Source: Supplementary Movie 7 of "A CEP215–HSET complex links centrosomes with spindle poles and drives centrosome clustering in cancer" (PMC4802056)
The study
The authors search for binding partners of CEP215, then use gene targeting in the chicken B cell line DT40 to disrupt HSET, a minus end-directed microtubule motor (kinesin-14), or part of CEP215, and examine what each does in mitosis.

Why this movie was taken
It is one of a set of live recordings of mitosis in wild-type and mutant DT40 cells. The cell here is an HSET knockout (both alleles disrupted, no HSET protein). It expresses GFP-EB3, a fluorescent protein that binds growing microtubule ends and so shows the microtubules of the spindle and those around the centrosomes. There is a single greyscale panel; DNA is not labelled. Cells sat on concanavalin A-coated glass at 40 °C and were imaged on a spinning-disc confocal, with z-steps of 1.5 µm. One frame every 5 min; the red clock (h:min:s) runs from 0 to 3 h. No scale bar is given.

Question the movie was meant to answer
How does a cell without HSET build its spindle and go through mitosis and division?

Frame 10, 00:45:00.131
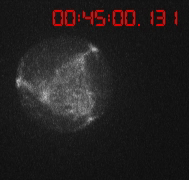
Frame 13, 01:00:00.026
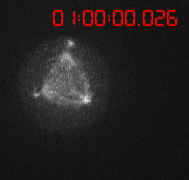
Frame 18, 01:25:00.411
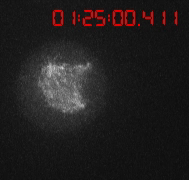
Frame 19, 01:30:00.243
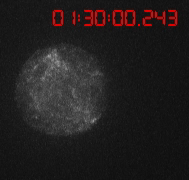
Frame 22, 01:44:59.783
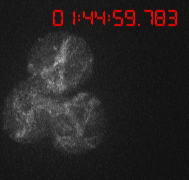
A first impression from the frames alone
A fourth arm forms late, but no matching daughter follows. Seen: a tuft appears on the right flank at 1:05. By 1:20 four tips can be discerned, and by 1:25 a distinct arm is set off by a concave edge. At 1:30 it is a faint tuft at the cell edge, yet three lobes form and a cleft cuts in near that side. Inference: it could be an acentrosomal pole, a disengaged centriole, or a pole turned into view. If the tip is additional, the cell changes its pole number during mitosis and only some poles direct cytokinesis.

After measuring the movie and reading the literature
Faint late arm on a three-pointed spindle
In one cell lacking the motor HSET, a three-pointed division spindle grows a faint extra arm shortly before the cell splits into three, but a second point fades at the same time, so it is not shown that the number of spindle poles changed.

What speaks against the finding comes first. This is one multipolar cell, and four tips are firmly visible in only two frames. When I measured how far each tip stands out, the arm scored 3.1-6.2 in frames 14-17, within the range of side bumps on wild-type bipolar spindles (4.1, 8.4, 10.0). It becomes strong only in frames 18-19, when the lower-left tip has gone or almost gone. Four strong tips never coexist. The tests that could settle the matter, centrin and DNA labels in full z-stacks, cannot be run on this movie.

There is still something there. Frame 16 has four tips at all five thresholds and frame 17 at four of five. The arm persists to frame 19 and turns with the top pole, 70-95 degrees away, so it belongs to the spindle and is not noise. The claimed start at 1:05 is not secure: in frames 14-15 the tuft is no brighter than other pixels at its radius.

The arm's tip is the dimmest in all six frames and carries no bright spot. In another HSET-null cell with two bright foci, blunt arms also appear and two lobes follow. My leading guess, about 40%, is a loose bundle of fibres without a centrosome, in line with the loss of pole focus that the authors score. Close behind are explanations by viewing angle: a fourth pole hidden in depth, or an original pole tilting into place. The exchange in strength between the arm and the lower-left tip favours these; their coexistence in frames 16-17 speaks against a simple swap. Dark nuclei in Movie 5 suggest limited depth, but the main movie's own frame 4 shows only a weak void. A split centrosome is less likely, since no focus is seen to split and centrosome integrity is reported as normal.

Three daughters are visible. Their crude volume, from one usable frame, is 0.82-0.89 of the parent, like a two-daughter control (0.86-0.92). A large fourth daughter is unlikely. The arm could not be traced to any furrow, so which poles directed cytokinesis is untested.

The paper calls the movie a multipolar mitosis and gives totals; I found no mention of an extra arm. A four-poled metaphase ending in three daughter nuclei is already published in human cells. What remains is one ambiguous case of a known kind.

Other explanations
(1) A fourth pole present throughout but hidden along z: about 25%. For: arm strengthens as the lower-left tip fades, as a tilting spindle would show; nuclear voids in Movie 5 are about half as bright as the surrounding cytoplasm, and some foci and daughters dim or vanish, suggesting limited depth. Against: only three foci are obvious in frames 1-3 and 8-13; in the main movie's frame 4 the centre is only slightly darker (38 against 45-52), so thin sectioning is not shown for this movie.
(2) No extra pole: an original pole tilts or turns into the arm's position: about 20%. For: lower-left tip fades as the arm grows and frame 18 has three tips; four tips coexist only weakly. Against: frames 16-17 show both at once at all or most thresholds, and the top pole is followed turning away from the arm's side.
(3) A new pole from centriole disengagement or PCM fragmentation: about 12%. For: it appears 30-40 min after a spindle is recognisable; HSET clusters disengaged centrioles in RPE1. Against: no bright focus at the arm tip, no splitting focus seen, and the authors report preserved centrosome integrity.
(4) Noise or display artefact: about 3% for frames 16-19; frames 14-15 alone cannot be told from noise.

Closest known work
Nearest: PMC2289843 (opened, passages). One H2B-GFP HEK293 example goes from a tetrapolar metaphase through a tripolar ana-telophase to three daughter nuclei. Same: more metaphase poles than products. Differs: DNA label, human cells, no HSET loss, no late-appearing arm. What is left as new is one ambiguous example in an HSET-null chicken cell with late appearance of the arm.
PMC5474744 (opened, passages): mitotic delay causes disengagement and PCM fragmentation in RPE1; HSET inhibition after delay gives a 7.5-fold rise in multipolar spindles. Differs: drug arrest, fixed scoring.
PMC12121739 (opened, passages): separates acentriolar foci, disengagement and de-clustering as causes of multipolar spindles after Myo10 or HSET knockdown. Differs: no single arm followed to cytokinesis in what I read.
PMC4802056, the source (opened): HSET-null multipolar and unfocused spindles.

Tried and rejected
Tip counting and tip prominence as specific markers of an extra pole: failed, since WT gives up to five peaks and third-peak prominences of 4.1-10.0. Watershed volumes merged touching daughters in the main movie. Gradient circle fits failed at frames 29 and 32 and on most mitotic parents, so the volume comparison rests on frame 26. Mapping the arm to a furrow was dropped because of rotation and shape change in frames 18-22. A rigid-body 3D test was not run: four projected points do not constrain it.

